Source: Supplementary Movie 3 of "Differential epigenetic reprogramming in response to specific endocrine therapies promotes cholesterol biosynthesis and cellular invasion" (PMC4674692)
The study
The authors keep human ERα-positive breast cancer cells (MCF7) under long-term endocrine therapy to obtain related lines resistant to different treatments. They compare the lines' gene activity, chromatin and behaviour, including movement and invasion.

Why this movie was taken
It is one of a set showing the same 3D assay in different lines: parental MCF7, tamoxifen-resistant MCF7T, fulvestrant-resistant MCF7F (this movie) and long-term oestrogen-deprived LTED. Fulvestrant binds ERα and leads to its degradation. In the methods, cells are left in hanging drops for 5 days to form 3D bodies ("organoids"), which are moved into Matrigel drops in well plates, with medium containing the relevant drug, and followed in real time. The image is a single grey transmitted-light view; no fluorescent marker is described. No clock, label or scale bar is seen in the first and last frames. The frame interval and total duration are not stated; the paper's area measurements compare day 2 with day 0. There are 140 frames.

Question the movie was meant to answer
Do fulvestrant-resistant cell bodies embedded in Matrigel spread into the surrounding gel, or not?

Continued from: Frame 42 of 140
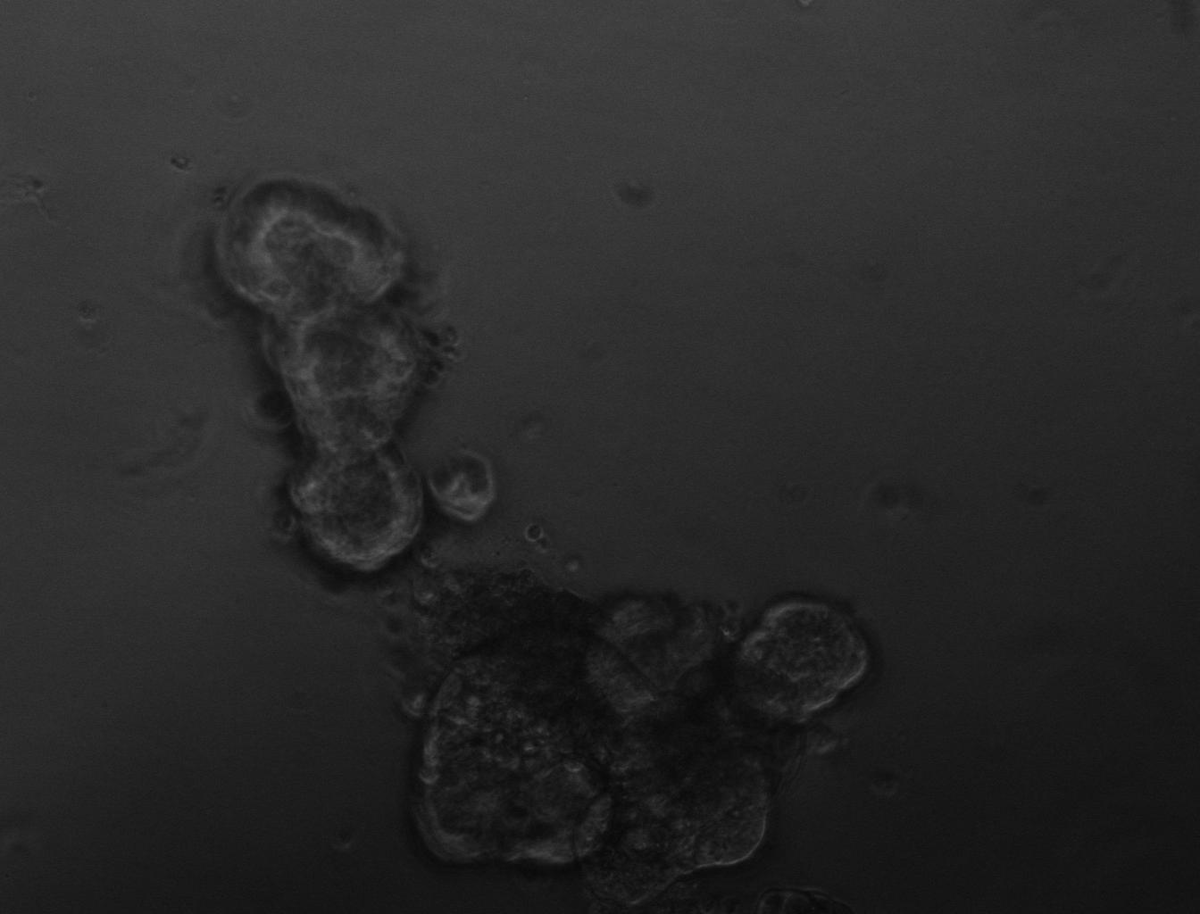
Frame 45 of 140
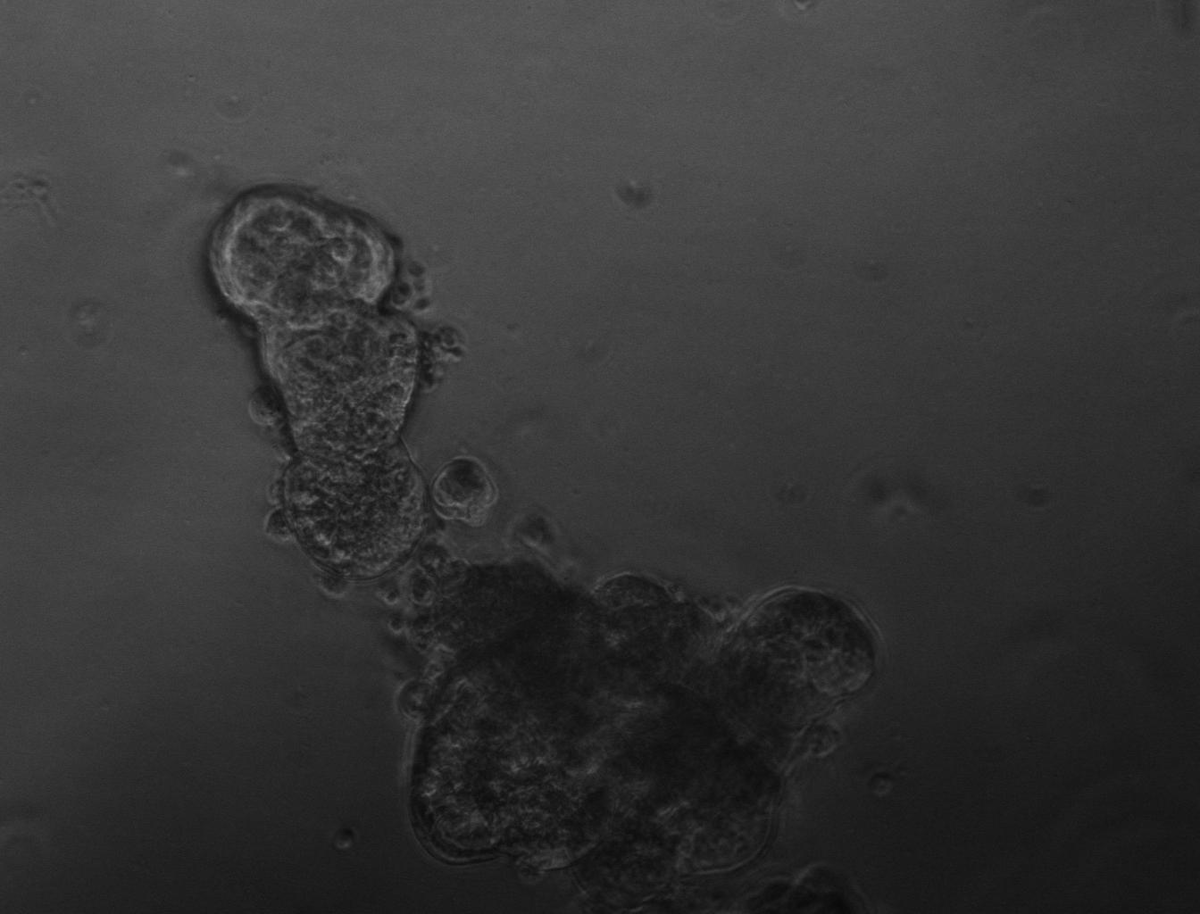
The chain keeps drawing together, with no sign of invasion. Focus jumps at the start, so I compare only the frames after it: the end lobe moves toward its neighbour while the side bud and middle lobe hardly shift. The second lobe between them therefore shortens slightly, as if pressed from its far side. Actomyosin pull through junctions remains the likeliest cause, though a tilting chain or residual focus drift could add to it.

The lobes again show granular, tightly packed cells inside continuous borders, and the apparent enlargement of the outer lobe probably comes from viewing it at a wider level. A thin, smooth line spans the groove between the second and middle lobes, perhaps a flattened surface cell or a clear blister. It stays against the lobes rather than pointing into the gel.

The side bud almost touches the middle lobe at this depth, so my earlier claim that they had separated is less secure. Small round bodies cling to the chain's flank without advancing into the Matrigel.

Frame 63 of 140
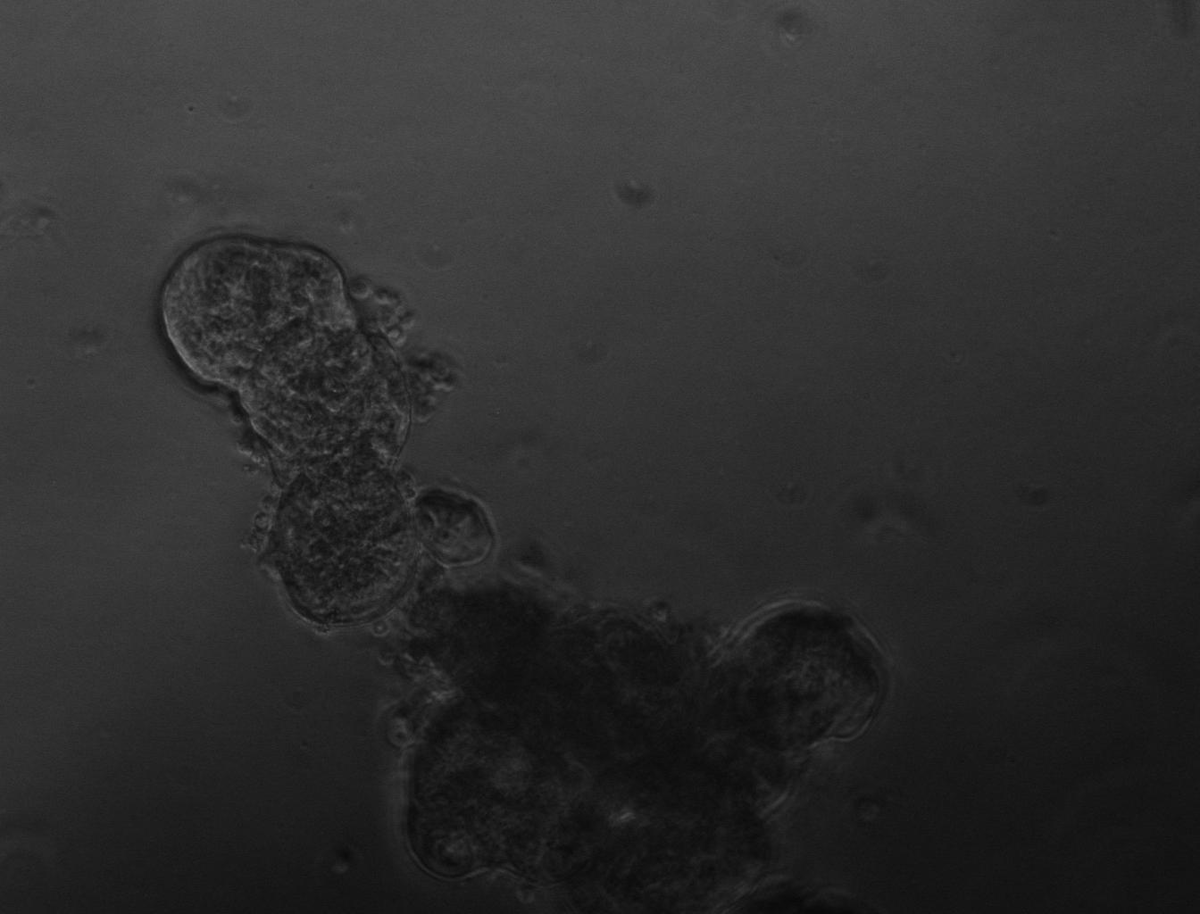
The chain is bending and packing together, still without invading. The end lobe moves toward the large mass and swings sideways, well beyond the shift shared by the loose bodies in the gel, and a sharper notch opens along the inner side of the bend. The second lobe grows shorter and rounder beneath it. Uneven actomyosin tension across the junctions probably pulls the lobes round, though buckling or rolling in a settling gel could look the same.

The side bud closes its gap with the middle lobe, and its near side ends pressed against it in a broad contact that lasts through several focus changes. This weakens my earlier reading that it had detached. Renewed E-cadherin adhesion is plausible, but overlap at different depths remains possible.

The end lobe's blister-like internal outlines give way to granular packed cells, mostly a focal-plane effect. Loose round cells still cling to the flank, and no strand leaves the visible rims. The large mass is too blurred to judge its texture.

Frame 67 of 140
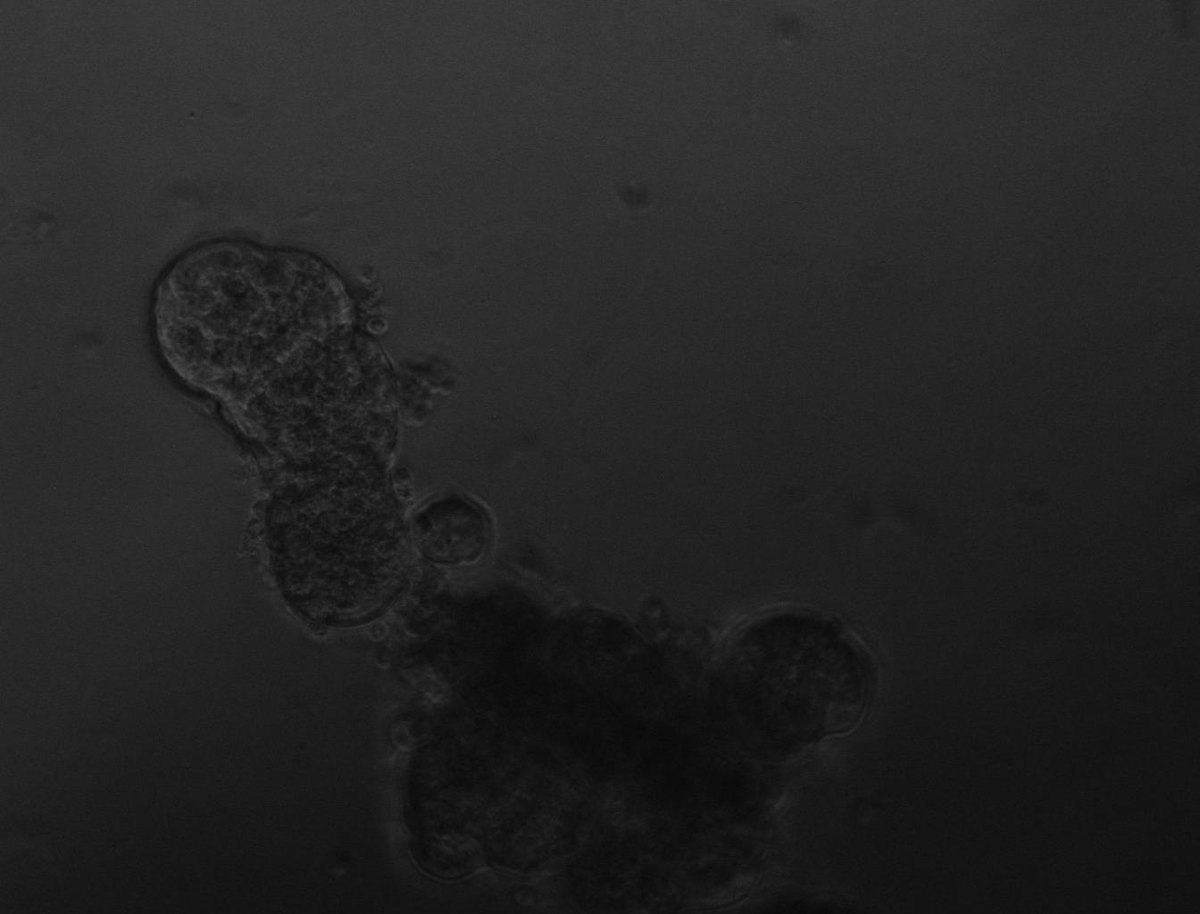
The cell bodies rearrange a little without invading, and the chain's contact with the side bud weakens again. The bud stays almost in place and becomes rounder, while the middle lobe's facing border draws back slightly, leaving a narrow contact where they had pressed broadly together. My earlier suggestion of renewed adhesion is therefore less secure; the contact may be weak, or partly overlap that changes with focus.

The upper chain lobes shift sideways while the large mass's lower lobe holds its position, so field drift alone does not explain it. The outer lobe's far border moves inward over several frames and keeps a smooth, convex rim. Cortical and junctional tension could do both, although rolling or a changed focal plane could mimic this. The notch along the chain's bend is shallower, so that bending is not simply progressing.

A streak far out in the gel lasts one frame, which supports drifting material rather than an invading cell. Small round cells still cling to the flanks, and no strand extends from the visible rims.

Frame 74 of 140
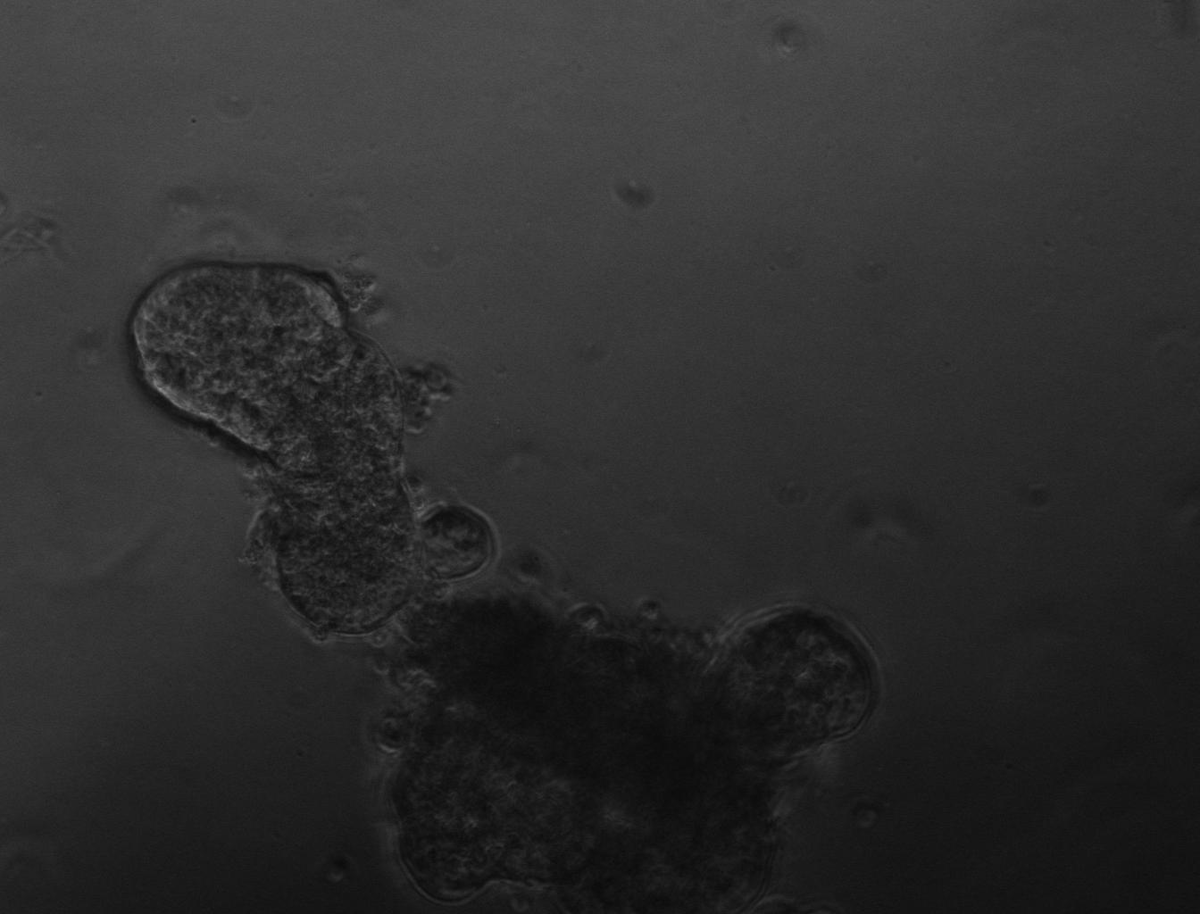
The two upper chain lobes now appear to be merging into one body. The groove on their outer flank fills out into a continuous, taut border, and the line dividing them internally grows faint as granular cells come to fill both sides. Cohesive tissues often coalesce this way, with cadherin junctions and cortical tension reducing the exposed surface. This tempers my early view that the lobes only touched, although rolling or refocusing could also hide the boundary.

The end lobe's top flattens and sinks toward the chain while its far side swings outward, both beyond the small shift of most loose bodies. Because a smooth, broad rim moves as a unit, this looks like rotation or reshaping, not invasion. The side bud again appears pressed against the middle lobe, so its contact remains unresolved. The lower lobe's outline widens as focus changes, so I would not call it growth. No strand enters the Matrigel.

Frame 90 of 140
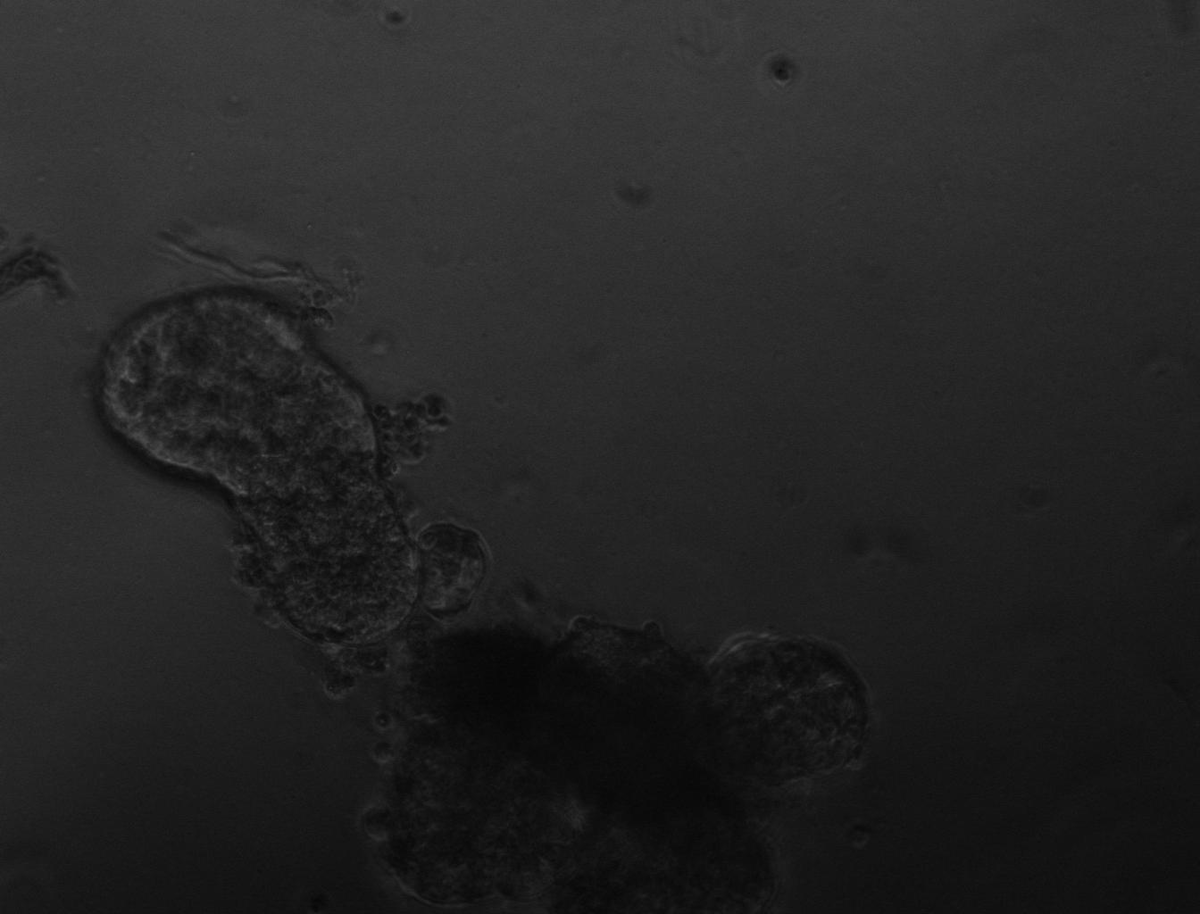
The two upper chain lobes increasingly behave as one body. The notch on their inner flank flattens into a nearly straight border and granular cells run across the former boundary, which strengthens my earlier reading of coalescence. Junctional adhesion and cortical tension would produce this by reducing exposed surface. A waist still separates this body from the middle lobe. The end lobe swings away from the chain's inner flank, beyond the loose bodies' shift; its sinking, though, roughly matches theirs and is largely drift.

The side bud becomes less round late on, lengthening along the face pressed against the middle lobe. Spreading adhesion is plausible, but overlap or a changing focal plane could mimic it.

A long strand appears beside the end lobe, holds its shape for several frames, then abruptly changes angle. It does not grow from the rim, so it is probably a loose fibre rather than an invasive protrusion. The clinging cluster resolves into rounded cells that remain beside the chain. No cells visibly advance into the Matrigel.

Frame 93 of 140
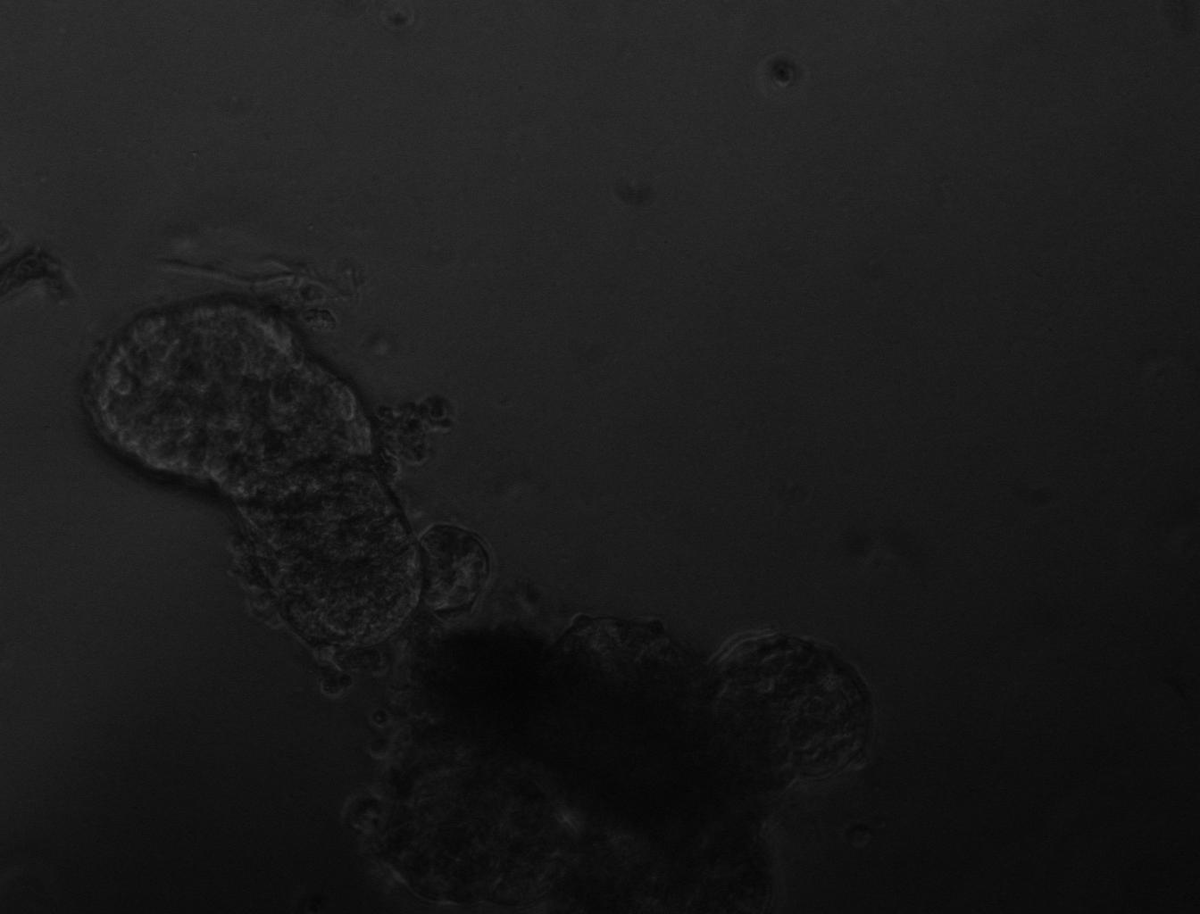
The cell bodies remain cohesive, but the two upper chain lobes look less thoroughly merged than I suggested. Their shared inner border goes from smooth to stepped, with shallow recesses between bulging groups of cells. The plane of focus changes too, so these contours may have existed at another depth, and my reading of near-complete coalescence was too strong. Surface cells could also be loosening or contracting unevenly, but no protrusion grows from the bulges.

The end lobe swings slightly outward and sinks while loose bodies barely move, so it probably rotates or reshapes as a unit. The side bud keeps its broad contact with the middle lobe, but a clear line still divides them, consistent with adhesion without fusion.

A rounded cell clinging to the large mass moves slightly outward along with the adjoining lower-lobe border. Outward tissue displacement or the changed focus explains this better than independent migration; neither advances as an invasive strand into the Matrigel.

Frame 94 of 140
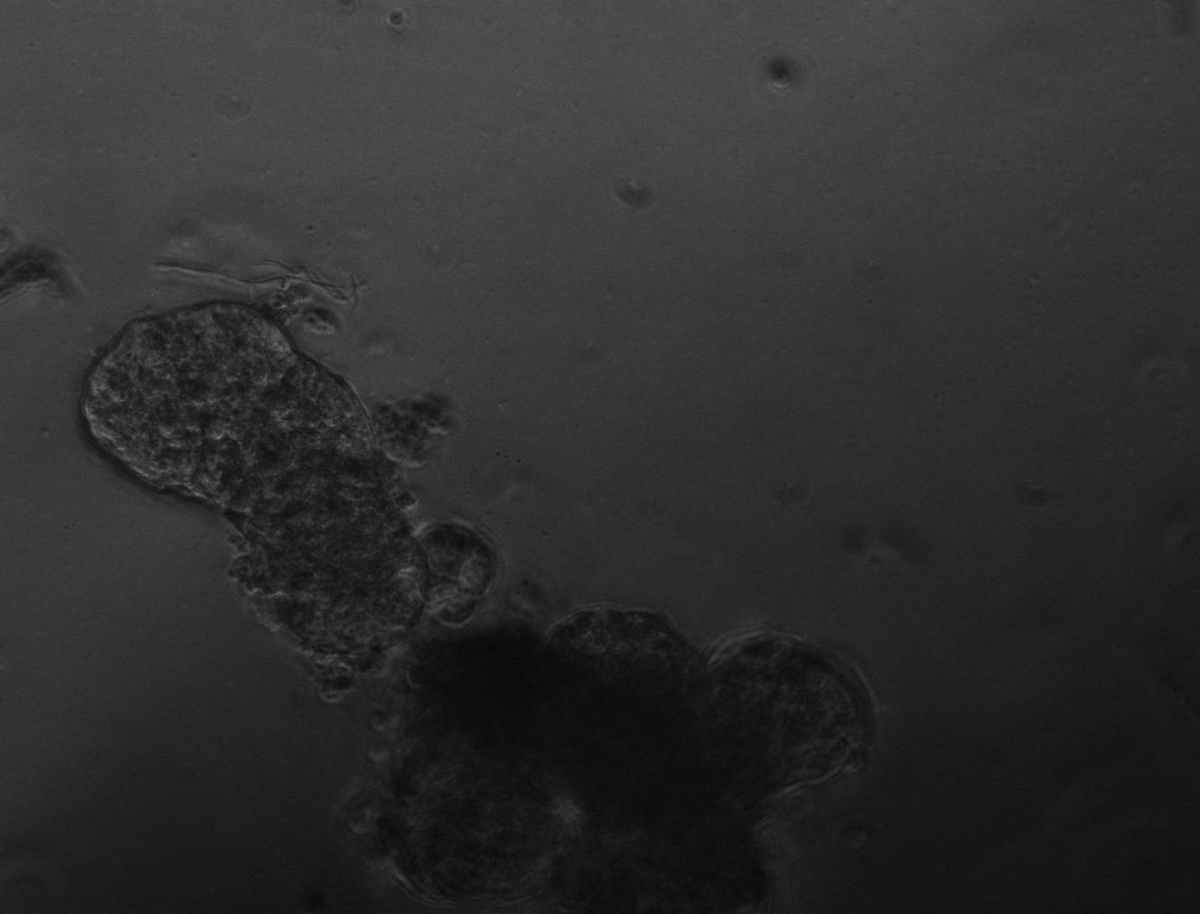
The cell bodies stay cohesive, and a shift in focus and illumination explains most of what looks different, so I infer no sudden remodelling. At this depth the second lobe's border is smooth and thin, so some of the finer steps seen along it were probably a matter of focal plane. The notch where it meets the end lobe remains, though smaller, despite the new plane, which suggests a real groove at an incompletely remodelled junction between the two lobes. Granular, packed cells also run into the middle lobe with little internal boundary, but overlap at different depths could hide a dividing line.

The side bud now resolves into a few large rounded compartments, probably swollen cells or fluid-filled spaces, with a small bulge at its base. It remains pressed against the middle lobe, and a visible line still separates them. The large mass's upper lobe has a smooth dome that stands slightly higher, as expected under junctional and cortical tension, though focus contributes. Rounded cells roughen the middle lobe's flanks, but none visibly advances. The fibre beside the end lobe keeps its place and shape, supporting a loose fibre over a growing protrusion.

